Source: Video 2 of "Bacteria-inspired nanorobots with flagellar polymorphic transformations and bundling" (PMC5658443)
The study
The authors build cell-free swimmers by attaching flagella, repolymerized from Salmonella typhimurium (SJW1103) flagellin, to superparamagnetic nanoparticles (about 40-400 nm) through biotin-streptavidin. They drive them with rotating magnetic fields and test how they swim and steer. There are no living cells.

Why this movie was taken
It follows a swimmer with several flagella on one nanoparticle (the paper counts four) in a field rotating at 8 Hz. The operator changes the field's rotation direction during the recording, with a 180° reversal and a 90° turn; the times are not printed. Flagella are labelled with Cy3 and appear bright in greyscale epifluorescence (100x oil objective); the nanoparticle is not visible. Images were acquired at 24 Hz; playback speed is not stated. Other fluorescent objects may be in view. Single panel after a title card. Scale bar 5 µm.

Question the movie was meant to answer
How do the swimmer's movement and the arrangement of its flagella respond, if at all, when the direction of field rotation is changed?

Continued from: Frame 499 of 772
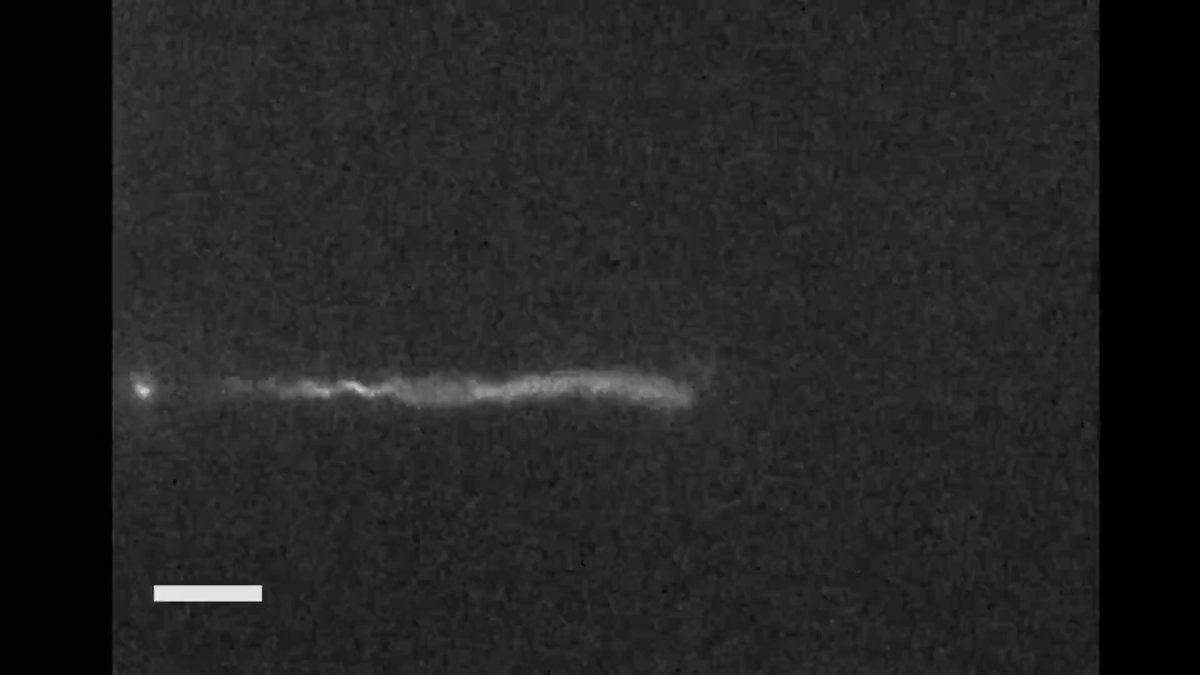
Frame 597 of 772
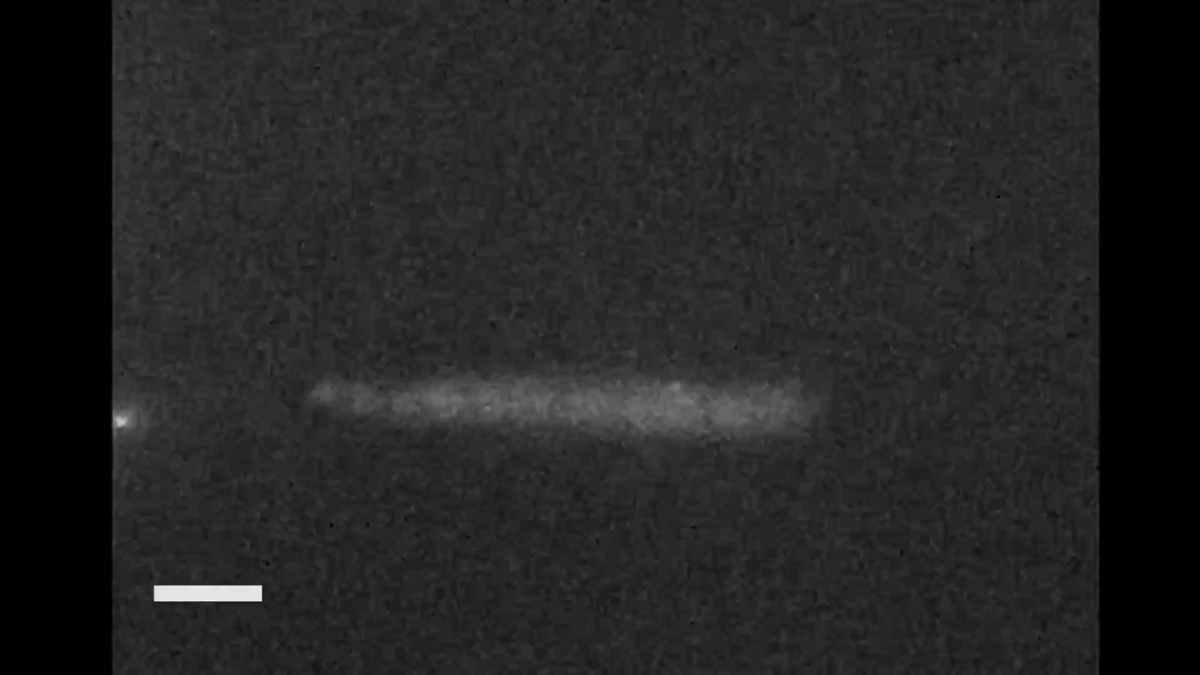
The swimmer reverses again: it swims about 3 µm farther forward at its usual pace, turns round in thrust within a few frames near 522, then backs up along its axis without a U-turn. Its original rear end retreats about 8 µm at a pace close to earlier runs, while the separate spot drifts slightly the opposite way, so bulk flow is unlikely. Another switch in helical rotation is the simplest cause. However, this is the third change of direction and the background describes one 180° reversal, so I cannot match each change to a command. No 90° turn appears.

Around the turnaround the filaments lie compact, with strands that seem to cross side by side, probably two or more filaments. Once backing starts, the original rear, now leading, broadens to roughly 3 µm, and the loosening then spreads until only the trailing tip is narrow. Filaments therefore do not gather at whichever end leads. The same end also flared first during forward swimming, suggesting a looser or angled attachment there, though tilt out of focus remains possible.

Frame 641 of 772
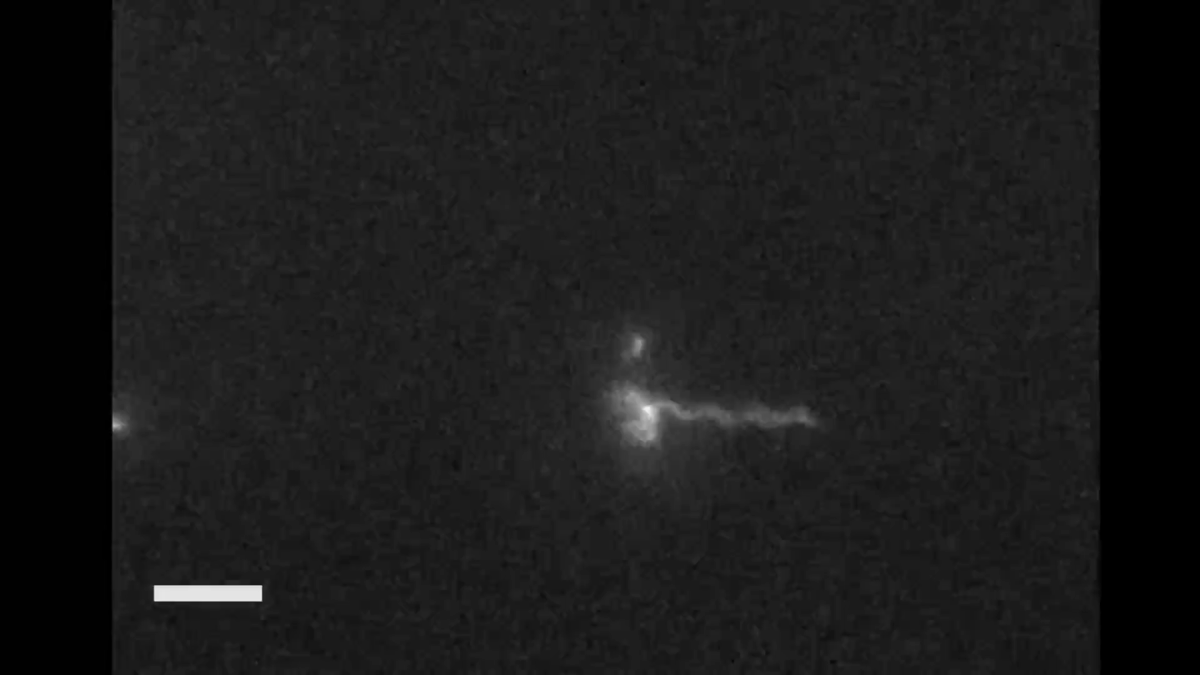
The swimmer abruptly loses its straight, two-ended form, the first sign of a response beyond reversal. It first backs up another 3 to 4 µm, while the original rear narrows to about 1 to 2 µm and the original front fans out and dims. Because either end can loosen, my suggestion that the rear has a permanently looser attachment now looks weak.

Then, within about seven frames, the visible length falls from about 23 to 10 µm. The body first kinks: its middle steps sideways by about 3 µm, with the front tuft swinging into a broad haze on one side of the step and a sharp strand on the other. Next the front disappears as an extended structure, and a bright, hazy knot sits near the former mid-body, from which one rippled strand about 8 µm long still points rearward. This is what a particle turned by a new rotation axis should do to filaments joined to it from opposite sides: the junction hinges, and the front filaments are swung out of line, perhaps partly end-on, so their Cy3 signal piles up there. Folding around the particle is also possible. A small bright object beside the body, which emerged from behind the swimmer as it backed past, barely moves during the collapse, arguing against bulk flow.

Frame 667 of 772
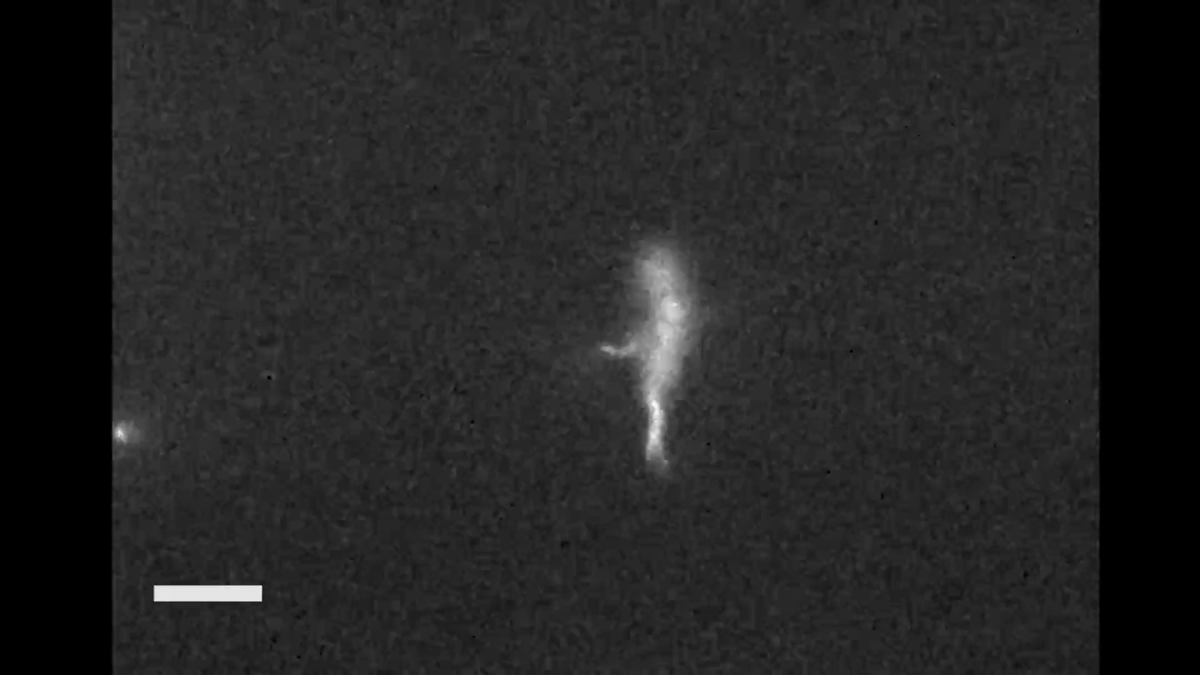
The swimmer reorients by about 90°, making this the best candidate for the commanded turn. Its old-rear strand lags behind a short arm that already lies along the new axis, forming an L. The strand then swings round within about ten frames, until the swimmer is nearly straight. Magnetic torque probably turns the particle and nearby flagella first, while drag holds back the long strand through a flexible junction.

Visible length remains about 10 to 11 µm rather than 23 µm. The total Cy3 signal stays close to that of the long, in-focus swimmer instead of halving, although display scaling varies, so the front filaments have probably folded onto the rear ones instead of being lost. This would gather the two opposite tufts into one bundle. The gathering is incomplete: the opposite end alternates between a hazy knob and a fan, probably sampling its rotation.

A short filament, about 2 µm long, now projects from the side. It is probably not the swimmer's own: the small object beside the body stays within about 1.5 µm of this place while the strand swings past it, shows as a dot, then lengthens as if a free filament seen end-on were tilting over.

In the last few frames both ends shift about 1 µm, fan first, while the separate spot drifts the other way. This may be the start of swimming along the new axis.

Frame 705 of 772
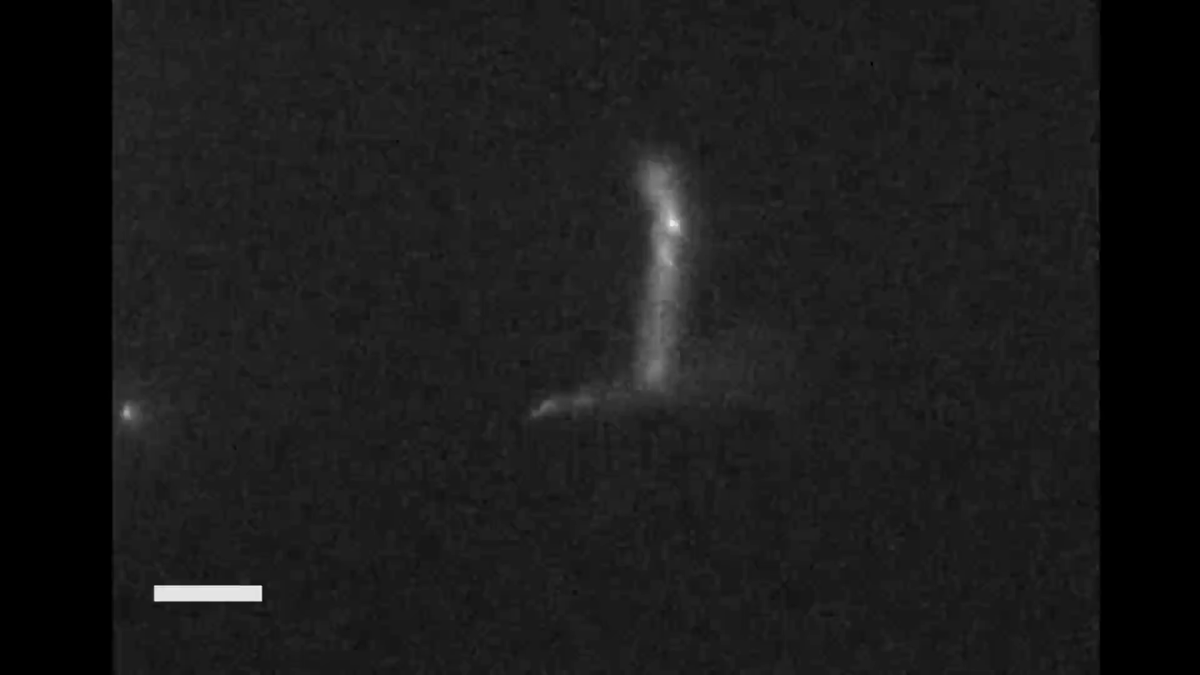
The swimmer now propels itself along the new axis, which completes a roughly 90° change of heading. Both ends advance about 4 µm at close to the earlier pace of 0.1 µm per frame, while the separate spot drifts about 1 µm the same way, so most of this travel is probably thrust from the turning filaments. Visible length holds near 11 µm. The front alternates between a bent tip with a bright knot and a rounded envelope, as expected if a rigidly bent particle junction is seen at different rotation phases. The knot keeps its place, about 3 µm behind the front tip, as the swimmer moves, so it is part of the swimmer and may mark the particle.

The swimmer's filaments stay gathered in one column. The side filament now shows at least 5 µm, with a faint haze beyond the opposite side, as if more of it were tilting into the focal plane. It stays behind as the swimmer advances, so that it appears to slip from mid-body to the rear end while keeping roughly to the old swimming axis. That fits a free filament lying across the swimmer better than one rooted in its bundle, though brief snagging is possible.

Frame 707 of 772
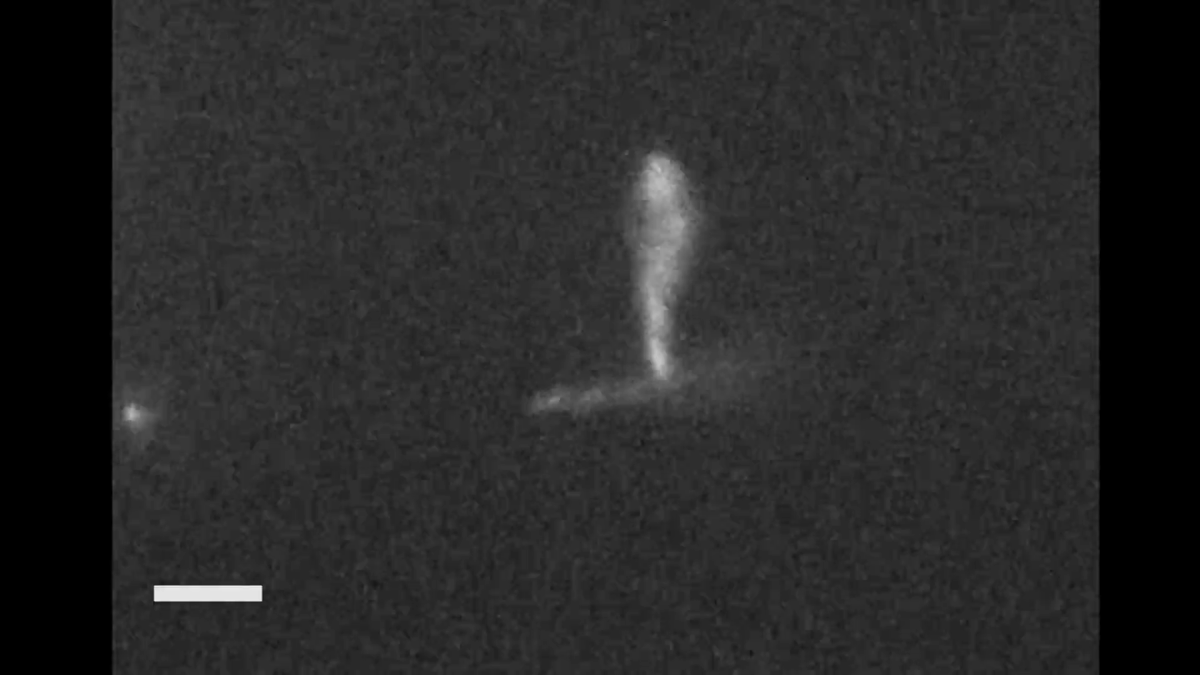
The swimmer is most likely just turning through another part of its rotation, with no new response to the field. Within two frames, its front changes from a bent arm with a bright knot to a rounded envelope about 3.5 µm wide, while the rear narrows from about 2 to 1 µm. This matches the alternation already seen along the new axis. If each movie frame is one acquired image, 8 Hz gives about two-thirds of a turn here, enough for a bent front to sweep out this shape. The tapered rear alone is therefore not evidence of tighter bundling. The front tip stays put, so no travel can be claimed.

The side filament still lies across the rear tip, roughly along the old axis. Its haze on the far side is now clearer, giving a possible span of about 12 µm, with that half probably out of focus. It looks more like a filament crossing or snagged at the rear than one peeling away from a root there, though attachment cannot be seen.

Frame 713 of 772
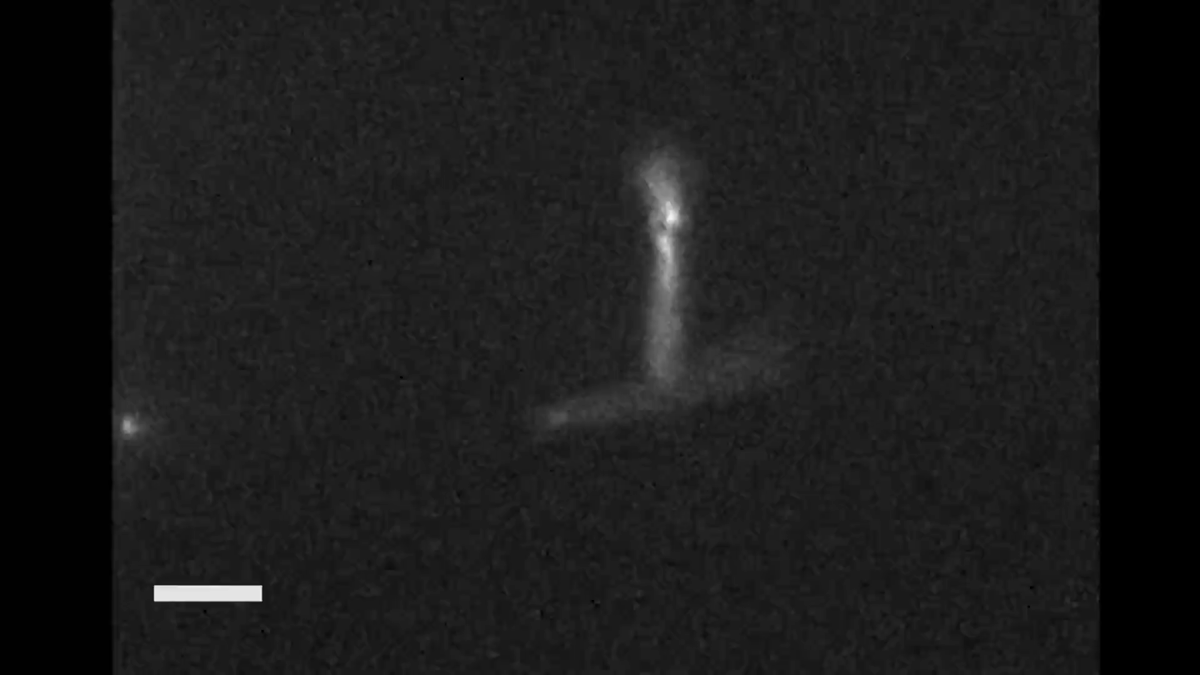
The swimmer is probably still turning about its new axis while making little headway. Its front tip moves by less than about 0.5 µm, whereas the separate spot and the near end of the side filament drift about 0.6 µm rearward. Weak thrust may just be offsetting this drift, but the blurred ends make that uncertain.

The rounded front envelope collapses into a narrow column with a bright knot about 3 µm behind the tip and a dim fan ahead, while the rear widens from about 1 to nearly 2 µm. The knot may be the particle junction or overlapping filaments. On the way the front elbow swings to one side and back, a sideways offset of about 0.3 to 0.4 µm each way, so the bent front is rotating. Focus thus shifts from one end to the other as it turns or tilts slightly, and this is not unbundling. With so few phases seen, the exact part of a turn between frames remains uncertain.

The side filament tilts slightly but still crosses the rear tip, with no visible gap: it is neither drawn into the column nor clearly left behind.

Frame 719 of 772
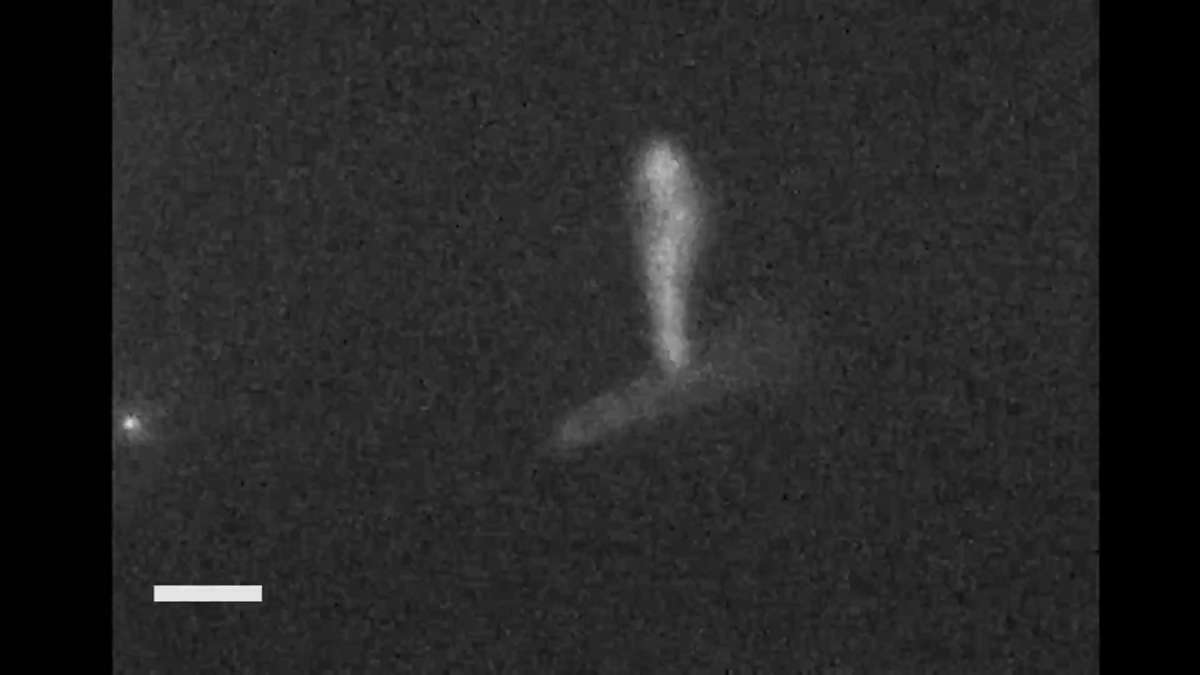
The swimmer keeps rotating about the new axis and edges forward at most slightly, with the side filament still crossing its rear tip. The rear tip shifts forward by about 0.6 µm at most and the front by a similar small amount, against roughly 0.15 µm of drift in the separate spot; with such blurred ends, this is only weak evidence of thrust. The front keeps its bright knot while its elbow flips from side to side, then returns to a rounded envelope about 3.5 µm wide as the rear narrows. That repeats the earlier alternation, as expected of a bent front seen at different rotation phases, so it is not rebundling.

The side filament briefly sharpens near its free end into a thin, rippled strand, supporting its identity as a helical flagellum, then blurs again. Its sharper half swings rearward by nearly 1 µm, continuing the slow turn of the whole filament away from the old axis. No bend can be made out where it meets the rear tip, so it is probably turning freely behind or beneath the swimmer; a light snag cannot be excluded.

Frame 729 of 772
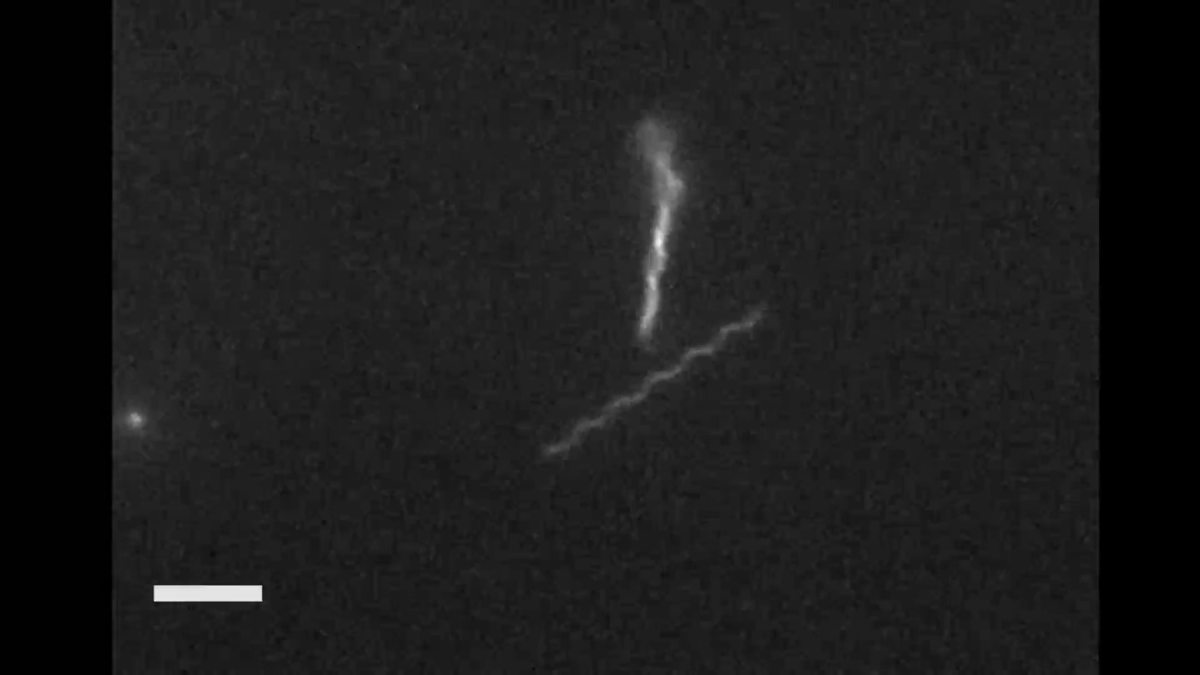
The swimmer pulls clear of the side filament and keeps swimming along the new axis. Its front and rear both advance about 1.2 µm, while the separate spot shifts about 0.2 µm and the side filament barely moves. A gap of about 2 µm opens behind the rear tip, with nothing seen joining the two.

Both objects sharpen together, so this is mainly better focus, not sudden bundling. The side filament is a nearly straight helix about 12 to 13 µm long with a pitch near 2.1 µm, close to the normal form of Salmonella flagella. Its ripples stay crisp, so it is probably not being driven. It is most likely a free filament that stood nearly end-on beside the swimmer before the turn and has since tilted flat, so it does not explain the swimmer's loss of length.

The swimmer's column is roughly five times as bright per unit length as this single filament in the same frame, as expected if about four or more filaments now lie together. That supports two tufts folded into one bundle. Its front tip shows a small ring about 2 µm wide, probably a filament end curling or sweeping round, and its elbow points to one side, then the other, as a bent junction would when rotating.

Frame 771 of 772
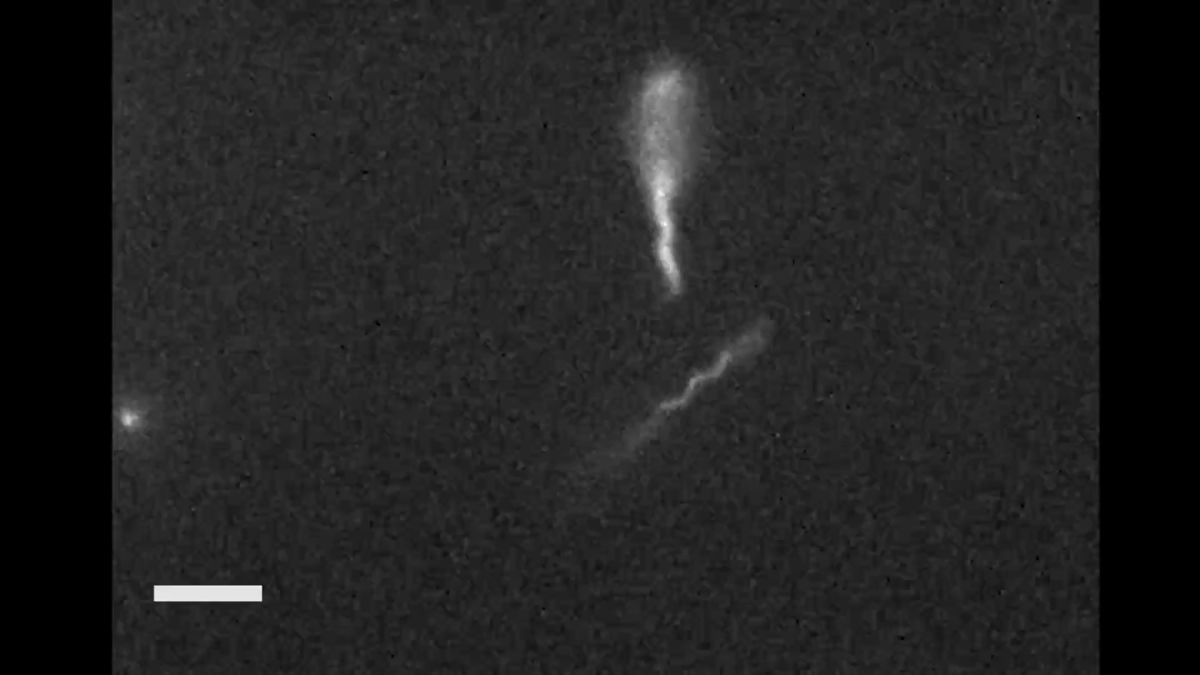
The swimmer ends the movie still propelling itself along the new axis, its filaments gathered only in part. Both ends advance steadily by about 2 to 2.6 µm while the separate spot hardly moves, so this is thrust, at roughly half the earlier pace. The side filament is left behind: the gap doubles to about 5 µm. Its sharp portion shifts from one end to the middle as it tilts through the focal plane, so it probably diffuses passively, with no attachment to the swimmer now.

The swimmer stays near 11 µm long. Its front alternates between a bright elbow and an envelope about 3.5 µm wide, and its rear between haze and a compact, rippled strand, as expected from rotation of a bent junction plus tilt.

Overall, the reversals redirected thrust without a U-turn or a consistent bundling change, whereas the 90° turn coincided with a lasting rearrangement, most likely the two opposite tufts folding together into one bundle.

